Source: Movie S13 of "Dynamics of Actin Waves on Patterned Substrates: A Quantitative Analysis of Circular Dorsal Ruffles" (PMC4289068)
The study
The authors film circular dorsal ruffles (CDRs), actin-based waves that rise from the upper surface of cells, in cultured mouse NIH 3T3 fibroblasts. They compare cells of natural, irregular shape with cells forced into a disk shape on printed fibronectin patches, and analyse how the waves behave.

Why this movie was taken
It shows a single cell that happened to have a disk-like shape with a central nucleus, without being plated on a protein patch. It is an example of a cell with a ring-shaped region between nucleus and cell edge. Single panel, phase contrast, no fluorescent marker; in this imaging CDRs appear as dark bands. No growth factor stimulation is mentioned for this cell; the usual medium contains serum. It is not stated whether the cell is standard NIH 3T3 or the X2 variant, which forms CDRs more often. Printed clock runs from -00:30 to 01:42, apparently hours:minutes (unit not labelled); negative times precede the paper's figure sequence. Scale bar 25 µm.

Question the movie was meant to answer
Where do CDRs form on a disk-shaped cell, and how do they move and change over time?

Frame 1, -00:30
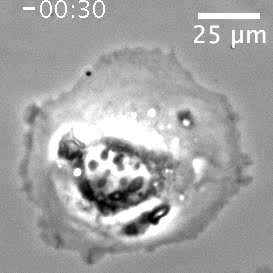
The system is a single, well-spread mouse fibroblast, about 90 µm across, with a thick cell body around the nucleus and a thin sheet of cytoplasm reaching out to an adherent edge. Actin polymerising under the upper membrane of that sheet can push up a circular dorsal ruffle, a travelling wall of branched actin. In other work, such ruffles depend on Rac, PI3-kinase and Arp2/3 signalling, and their closure is linked to macropinocytosis and receptor uptake. Because the nucleus and organelles fill the centre, the thin cytoplasm forms a roughly ring-shaped track, and the movie asks where waves arise on it and how they travel.

At this moment the cell appears to be without a developed wave: no continuous dark band crosses the broad lamella. Actin is probably active at the margin, where short dark folds and small projections suggest peripheral ruffling. The nucleus, holding several dark bodies that are probably nucleoli or chromocentres, lies off-centre, so the track is wider on one side. Phase-bright round vesicles around it may be macropinosomes or other vacuoles. The dense dark structures flanking the nucleus, and the small dark patch out in the lamella, could be compact ruffles, thick cytoplasm or adhering material; only their movement can tell.

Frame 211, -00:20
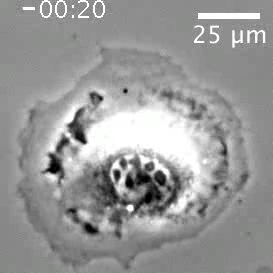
The cell has switched from local folds to actin waves around much of the nucleus. One ruffle matured below the nucleus, moved outward into the thin cytoplasm, and its strongest activity then shifted clockwise past the left flank to the upper left, leaving weaker remnants behind. This fits actin assembling ahead while older network disassembles, rather than a fixed fold being carried along. The dense structure on the nucleus's left flank was a second compact ruffle: within about a minute and a half it loosened, left the cell body and crossed into the upper-left lamella, where it lasted until about -00:24. On the opposite flank, fragmented dark ruffles arose later and now form a broken arc; whether they are separately nucleated or part of the same wave is unclear.

Both dense structures left open earlier were therefore probably ruffles. The small dark patch in the lamella vanished within about half a minute beside a phase-bright droplet that outlasted it, as a closing ruffle would if it formed a macropinosome, although uptake is not shown. The outer margin held roughly in place, so the wave travels within the dorsal sheet without advancing the edge. The nucleus shifted about 10 µm away from the strong left-hand front, possibly through cytoskeletal forces or cytoplasmic redistribution.

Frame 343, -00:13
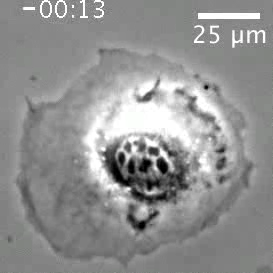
The two ends of the left-hand ruffle system travelled apart around the cytoplasmic ring, leaving the broad left lamella without a wave. One front continued clockwise across the upper lamella; the lower fragments went the opposite way, to beneath the nucleus, ending as a small V-shaped ruffle. The quiet sheet behind them fits an excitable actin system in which recently active cortex is temporarily refractory, although local loss of activators would look similar.

On the right flank, the broken arc spread toward the margin and largely faded, then dark ruffles reappeared there by -00:13. That second arc may be the clockwise front arriving from above, but the waves fragment and merge too much to exclude fresh nucleation.

The thick cytoplasm drew in by roughly 10 µm on the left while the outer edge stayed put, widening the thin track. The nucleus moved about 6 µm toward the upper lamella, mostly late, so cell-body position and wave territory keep changing together; which drives which remains open.

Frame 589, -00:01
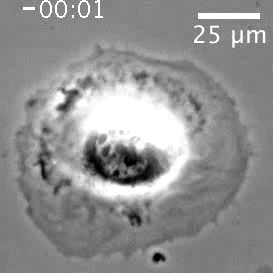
The cell has sent one actin front clockwise down its right side and has re-excited its left and upper lamella. The upper ruffle and right arc joined into one almost continuous wave, supporting the earlier idea of a front arriving from above. Its leading end swept down the right flank to beneath the nucleus at about 4-5 µm/min, if the clock is hours:minutes, leaving the lower-right lamella quiet; by -00:01 only a small remnant of it is left there. The V-shaped ruffle reversed its earlier direction, moved clockwise to the lower left, then gave way to fragments along the left and upper lamella. Upper fragments appeared before the left arc filled in, so spread and fresh nucleation probably both contribute. Re-excitation of the left sheet fits cortex that has recovered from refractoriness.

The thick cytoplasm drew into a compact dome, whose halo now hides much of the nucleus. The nucleus shifted roughly 6-8 µm left, toward active ruffles this time, which weakens any simple idea that fronts push it away. The upper-left margin filled out its concavity by about 7 µm as ruffles arrived, suggesting local protrusion, though causality is unproven.

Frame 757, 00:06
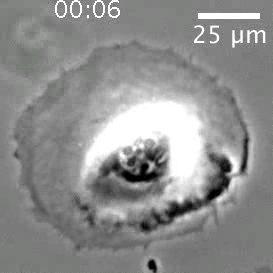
The cell has replaced its scattered ruffles with one dense actin front on the right and lower flanks. The left arc did not join the clockwise movement: from about 00:00 it separated from the upper front, contracted toward the nucleus and slid counterclockwise down the left flank, leaving only fragments at the lower left by 00:03. The remnant beneath the nucleus also faded. The upper front condensed, and its trailing end swept clockwise to the right flank at roughly 10-15 µm/min. New fragments in the lower-right lamella by 00:04 extended the arc toward the lower left, so recently quiet cortex was excitable again within minutes. The sheet left behind is smooth, consistent with actin disassembly and refractoriness.

From 00:04 thick cytoplasm spread toward this front and the nucleus followed by roughly 6-8 µm, again toward the active side. Actin pulling or weaker cortical tension there could explain this; neither is tested. Rounded bodies within the nucleus now show bright centres and distinct rims, probably because the dome has lifted them out of focus; nucleoli or chromocentres remain the likeliest identity.

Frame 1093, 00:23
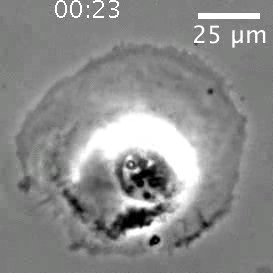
The cell has settled into a persistent rotating actin wave. From beneath the nucleus at 00:09, the dense segment swept clockwise past the left flank, across the upper lamella and down the right, returning beneath the nucleus by 00:23. One lap took about 14 minutes, or roughly 12 µm/min around the track, so cortex becomes excitable again within one circuit.

The wave has a polarity: sparse ruffles run ahead, farther out, while the dense ruffle closes the rear, nearer the nucleus. A flattened lobe of cytoplasm rotates between them, and the thick dome re-forms after the dense end passes. Probably the cortex yields at the leading end and contracts at the trailing one, though tension is not measured. Folds at the cell margin appear in the wake, suggesting that peripheral actin recovers as the dorsal ruffle leaves.

The nucleus wandered several micrometres, at 00:12 sitting opposite the active left flank, so the earlier idea that it follows the front does not hold generally.

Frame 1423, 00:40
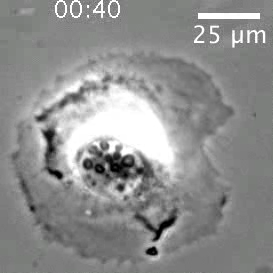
The rotating actin wave has continued its circuit by handing over from its dense rear to the sparse ruffles ahead. The rear kept its pace past the left flank to the upper right by 00:31, then shrank to a compact patch on the right flank by 00:34 and faded by 00:36. By then ruffles were spread beneath the nucleus and up the left flank, and the trailing end of this broken arc lay just clockwise of the dying patch. The same wave therefore probably carried on, although fresh nucleation at some spots is possible. By 00:37 the ruffles formed a long arc. It then swept clockwise to the upper lamella, clearing the lower sheet but leaving a detached V-shaped ruffle there.

The right margin retracted by about 13 µm around the time the patch collapsed beside it, narrowing the track; roughly half of this came first, so collapse alone cannot be the cause. Adhesion loss or local contraction may be responsible. The edge is therefore no longer a fixed boundary.

The nucleus moved about 14 µm left. As surrounding cytoplasm flattened, its round bodies appeared solid and dark within a smooth outline, as expected of nucleoli or chromocentres whose rims at other times are focus effects.

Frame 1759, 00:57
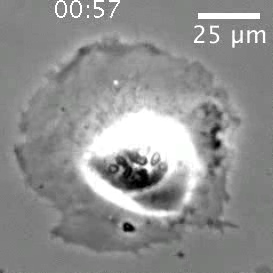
The cell sustains one rotating actin wave, with a lap of roughly 13 minutes. The dense rear swept from the left flank over the upper lamella by 00:43, down the right flank, beneath the nucleus by 00:48, and around again to the right flank by 00:57. At 00:51 it shrank to a compact patch at the lower left while sparse ruffles spanned the upper track, then became a long arc by 00:54. This repeats the 00:34-00:37 handover, so condensation of the rear, with ruffles ahead taking over, may be a recurring phase.

The rear crosses the upper lamella at about 15-20 µm/min, but nearer 10 below. Around 00:55 the left and upper parts of the arc shrank inward almost together, so long arcs partly collapse toward their leading end, which makes the rear seem fast. Phase-bright droplets dot the upper lamella just behind the wave at 00:43; they may be macropinosomes.

The right margin re-spread, so its retraction was reversible. By 00:57 the lower margin had drawn in, leaving a spike like a retraction fibre, while the upper edge thickened in the wake, fitting renewed peripheral ruffling. Contraction and adhesion turnover could both contribute. A flattened cytoplasmic lobe again faces the active flank.

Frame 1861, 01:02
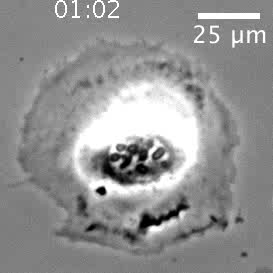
The rotating actin wave has continued on schedule but has shed a second piece. Its dense part swept clockwise from the right flank to beneath the nucleus at roughly 8 µm/min, about 13 minutes after its last arrival there, while sparse ruffles ran ahead to the lower left. The right flank cleared behind it.

By 00:59 a fragment remained at the upper right, where the trailing end had been; it then spread back, counterclockwise, across the upper lamella. Wave breakup beside recovered cortex could produce this, although fresh nucleation is possible. Sparse upper ruffles are therefore not always the leading part of the wave.

The cytoplasmic lobe shifted from lower right to beneath the nucleus and flattened there, while a steep dome edge re-formed on the right, again following the dense segment. A compact dark body moved about 18 µm, clockwise and in toward the nucleus, keeping its shape. It is probably a particle from the medium: it settled at the lower margin around -00:06 and lay nearly still below the nucleus until the last few minutes. Inward cortical flow could now be carrying it, though its attachment is unknown.

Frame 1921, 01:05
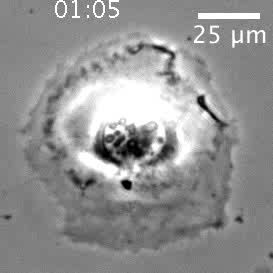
The rotating actin wave has reached its recurring condensation phase, but now a strong second front competes with it. The dense ruffle beneath the nucleus swept clockwise at roughly 10-15 µm/min, lost its trailing end and shrank to a faint V at the lower left by 01:05. Sparse ruffles line the track from the left flank to the top, much as they did at 00:51, one lap earlier.

The difference is at the upper right, where the shed fragment sharpened into a thin, continuous ruffle by 01:04, then broke. One piece moved counterclockwise into the upper lamella; the other lies on the right flank near the margin. Recovered cortex on both sides could let a fragment spread both ways, and the two systems may collide.

The dome's lower edge flattened, lobes spread left and right, and the nucleus moved about 8 µm toward the upper lamella. The dark particle moved about 10 µm counterclockwise along the nucleus's lower edge, so simple inward flow no longer explains its path; it may follow the shifting cell body.

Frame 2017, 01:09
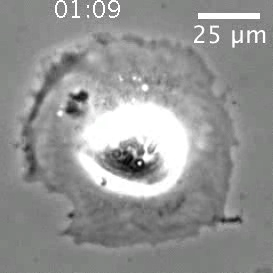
The rotating actin wave appears to have ended by merging with its counter-rotating rival. By 01:06 the sparse ruffles on the left flank had sharpened and joined the counterclockwise upper ruffle into one long arc. Both ends of this arc then drew together and inward, and by 01:09 only a compact, fading patch remained in the upper-left lamella. Where the two systems met, the facing fronts could cancel, since neither has recovered cortex to enter; colliding circular dorsal ruffles are also known to fuse into a single closed front (PMC5481797). The joined arc then closed much as a single ruffle does. Such closure does not require contraction, because ruffles in other fibroblasts form and travel normally when myosin II is inhibited (PMC3080874).

Phase-bright droplets now dot the cleared upper and left lamella. They may be macropinosomes, as ruffle closure produces in other work, but uptake was not tested. The right-hand fragment travelled clockwise toward the lower right and died by 01:08; faint folds below the nucleus could be a remnant or new nucleation.

As the dorsal wave closed, a thick peripheral ruffle formed along the neighbouring left margin, consistent with actin or its activators being freed for the edge. The flattened lobe retracted, and the cell body rounded into a steep dome.

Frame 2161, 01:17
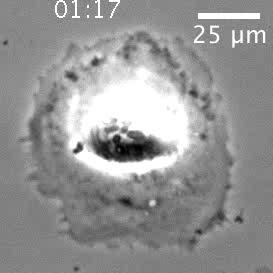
The cell's cortex has stayed excitable after the rotating wave died, and has produced two new actin waves on opposite sides of the nucleus. The faint folds left beneath the nucleus grew into the lower wave, while the upper one appeared in the upper-right lamella by 01:10, without a visible link to the dying patch. Unlike the rotating wave, the upper arc spread both ways, its left end reaching the left flank by 01:15 at roughly 8 µm/min, then fragmented. This fits recovered cortex on both sides.

The lower arc condensed near the margin by 01:14, broke up, and by 01:17 survived only as a small inward patch. A phase-bright droplet beside it may be a macropinosome.

Flattened cytoplasm first faced the lower wave, then that edge drew in by about 8 µm as the thick dome spread toward the upper arc. The left peripheral ruffle faded by about 01:14 and began to grow again while the dorsal arc lay beside it. Competition between edge and dorsal actin could explain the fading but not the regrowth. The dark particle rode about 17 µm clockwise along the dome's edge, mostly by 01:12, suggesting transport with the cell body's boundary.

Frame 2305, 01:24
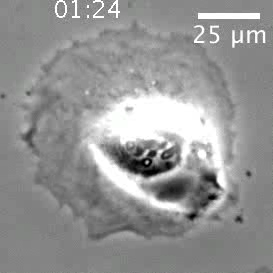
The upper actin wave split in two, and only its clockwise half survives. The fragmented arc rejoined by 01:18, so its breakup was transient. Its middle came close to the top margin, then buckled inward and broke at about 01:19, perhaps because a front with no cortex left to enter reverses or dies at the edge.

The left half moved counterclockwise, curled into a nearly closed ruffle at 01:20, then contracted toward the cell body and faded by 01:23. Its inward closure resembles classic CDR behaviour; droplets appear in the upper lamella, but are not clearly tied to it. As it closed, a thick peripheral ruffle appeared on the left margin beside it, as in the 01:09 collapse. The right half condensed: its rear swept down the flank at about 10 µm/min, its leading end at about 5, packing actin into a dense patch at the lower-right margin. The lower wave died by 01:18.

A flattened cytoplasmic lobe now reaches that patch, and the nucleus followed about 10 µm, consistent with local cortical yielding or pulling. The upper-right margin spread several micrometres in the wake, while the lower-left edge drew in by about 7 µm, suggesting linked protrusion and retraction.

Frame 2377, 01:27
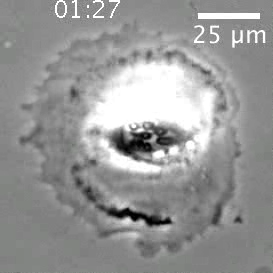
The cell has released its packed actin patch as a travelling wave again, and has started a second arc on the opposite side of the nucleus. The dense patch left the lower-right margin from 01:24 and swept clockwise beneath the nucleus. Its rear kept to about 8 µm/min, while sparse ruffles extended the leading end to the lower left at roughly 15 µm/min, so the wave lengthened instead of condensing. Crowding at the margin had therefore only stalled it. A shed fragment on the right curled up and vanished by 01:27.

Scattered ruffles appeared in the upper lamella around 01:26 and formed a broken arc down to the right flank by 01:27. No link to the lower wave is visible, so fresh nucleation in recovered cortex is likely.

The lower lobe drew in as the dome spread about 13 µm toward the new arc, and the nucleus followed by about 7 µm. Rounded protrusions pushed out from the lower margin behind the departing wave, again fitting renewed edge activity in its wake.

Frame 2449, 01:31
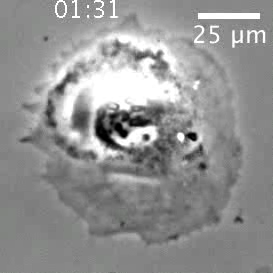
The cell has linked its opposing actin waves into one C-shaped front around the left of the nucleus, much like the arrangement that preceded the 01:09 collision. The lower wave's rear swept clockwise at roughly 15 µm/min, leaving the lower sheet smooth. Meanwhile the upper arc extended down the left flank, moved outward there, and met the lower fragments by 01:30.

On the right flank the arc sharpened against the margin by 01:29, then broke. Its upper piece withdrew inward and counterclockwise, while its lower piece curled toward the nucleus and fragmented. The margin probably blocked further outward travel, leaving retreat or spread sideways. Phase-bright droplets where it broke could be macropinosomes. The right lamella is now thin and smooth, consistent with actin disassembly.

The thick dome spread toward the C-shaped front and the nucleus followed by about 12 µm, while granular cytoplasm flattened on the right. Local cortical yielding on the active side or contraction behind could drive this.

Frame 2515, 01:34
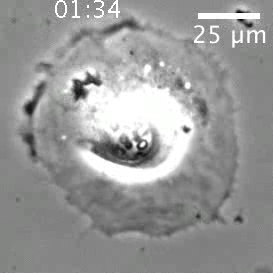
The cell's C-shaped actin front has closed inward and collapsed, ending much as the 01:09 collapse did. Its upper-right end broke up by 01:32, while the left arc sharpened close to the margin. The arc buckled inward at the upper left by 01:33, and its parts then contracted within about a minute into a closed ruffle roughly 10 µm across, leaving a lower-left remnant that soon faded. By 01:34 only a ragged patch survives. The front had reached the margin and could spread no farther, so it probably reversed there and closed; whether contraction helped is not shown, nor is macropinocytic uptake.

As the dorsal wave collapsed, thick ruffles grew along the left and upper margins and filled in between former spikes. Edge ruffling has now followed dorsal closure on this side several times. Actin or activators released by the closing ruffle could feed the edge, but the margin might equally be recovering in the wave's wake.

The nucleus, clearly outlined while its cytoplasm was flat at 01:33, moved about 8 µm away from the closing ruffle as the dome re-formed. A small dark patch on the right flank may be a new ruffle.

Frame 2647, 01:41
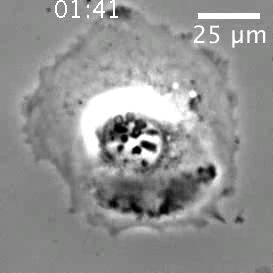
The cell has grown its small right-flank ruffle into a new actin wave, showing that the cortex recovered within minutes of the last collapse. From 01:35 it spread both ways, reaching the upper lamella and, at roughly 8 µm/min, the lower right. A separate patch below the nucleus at 01:37 probably nucleated afresh, and by 01:38 the fragments formed a broken C around the right side.

The arc split on the right flank by 01:40. Its upper part withdrew there and shrank to a small patch, clearing the upper lamella, while the lower part sharpened into an almost continuous front, then broadened and clumped by 01:41. Folding or inward contraction could contribute; closure is not visible.

Cytoplasm flattened beside the lower wave, but the nucleus barely moved, so flattening need not pull it along. One body near the right side of the nucleus was strikingly bright-centred at 01:38. At 01:39 a compact dark body slid out from the same spot and began to wander across the nucleus, leaving an elongated, solid dark body behind. The bright centre was therefore probably focus or overlap, and the wanderer may be the particle seen earlier, riding over or under the nucleus. Left peripheral ruffles thinned as dorsal actin returned, although the top margin still protruded about 5 µm.

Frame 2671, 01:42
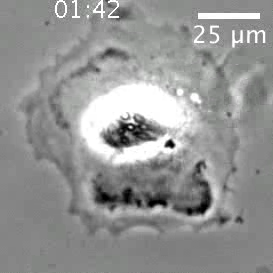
The cell keeps its lower actin wave going and ignites a second one on the opposite side of the nucleus. Small ruffles appeared in the upper lamella, cleared only minutes earlier, and within about a minute formed a broken arc down the left flank. With no visible bridge to the lower wave, fresh nucleation at several spots in recovered cortex is likely. The right-flank patch died.

The lower wave did not contract: its clumps redistributed into an angular, U-shaped front, whose lower-right corner pushed outward several micrometres. Its right tip curled inward.

The thick dome nevertheless re-formed around the nucleus beside this strong wave, so nearby dorsal actin alone does not keep cytoplasm flat. The wandering dark body moved a further 13 µm, past its neighbours and beyond the nuclear outline, so it cannot be a nucleolus or chromocentre and is probably the mobile particle. The recording ends with opposed waves. That arrangement joined and closed after 01:27, but after 01:11 the lower wave died alone and the upper one split, so the outcome here is open.

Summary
This fibroblast's thin dorsal cytoplasm behaves like an active actin sheet that fires, quiets and recovers within minutes, with Arp2/3-driven assembly the probable engine. The thick nuclear region and the cell margin bound a ring-shaped track. Early on (-00:30 to 00:06), local ruffles grew into arcs that split, fragmented and partly merged, until one dense front remained. From about 00:09 to 01:02, a wave circled clockwise, taking roughly 13 minutes per lap (11-15) if the clock is hours:minutes. Twice, near 00:35 and 00:52, its dense rear shrank to a patch and died while sparse ruffles ahead carried the circuit on. A fragment shed by 00:59 spread counterclockwise, and by 01:09 the opposing fronts had merged into one arc and closed in the upper-left lamella. New arcs then arose repeatedly on opposite sides of the nucleus. Some split or buckled inward at the margin, and a C-shaped front closed to a small ruffle by 01:34. Two opposed waves were active when recording ended at 01:42. Throughout, the cell body flattened and re-formed a dome, usually flat beside the active wave.

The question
The movie answers it clearly for this one cell. The ruffles form in the thin lamella between nucleus and margin, with no fixed origin: below the nucleus, on either flank or in the upper lamella. They travel mainly around the ring, typically at 8-15 µm/min and most persistently clockwise (00:06 to 01:02), although arcs and fragments can move counterclockwise. They lengthen, condense, split, stall at the margin, and merge or close inward. The frames at 00:06, 01:05 and 01:27 show a dense front, competing fronts and opposed arcs. Phase contrast cannot separate fresh nucleation from faint spread, and one cell cannot show that disk shape causes rotation. Nor does it settle the type of wave: recurrent dorsal ruffles have been described as an excitable system (PMC5902610), but also as fronts in a bistable one, where ruffles reverse and close without myosin-driven contraction and spiral when unstable (PMC5481797).

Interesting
First, the rotating wave seems to have been ended by its own shed fragment (00:59-01:09), as expected if wave breakup beside recovered cortex creates a counter-rotating rival. I am moderately sure; imaging F-actin and PI(3,4,5)P3 reporters would show whether the fragment is continuous with the parent wave and what is lost where the fronts meet.

Second, peripheral ruffles on the left and upper-left margin thickened as dorsal ruffles beside them closed (01:09, 01:22, 01:34), peaking about 2-3 minutes after the local dorsal activity. Other sectors of the edge show no consistent relation. Actin or activators released by closure could feed the edge, but plain recovery in the wake fits too, and the positive link speaks against a simple moment-to-moment trade-off. Confidence is low to moderate. Photoactivated actin in a closing dorsal ruffle would show whether its subunits reach the edge.

Third, a flattened cytoplasmic lobe usually accompanied the wave, while the nucleus followed inconsistently. The cortex may yield beside the front and contract behind it. Confidence is low to moderate, because the dome re-formed beside a strong wave at 01:42. Since dorsal ruffles in other fibroblasts survive myosin II inhibition (PMC3080874), mild blebbistatin with traction force microscopy could show whether the dome cycle, unlike the wave, needs myosin.

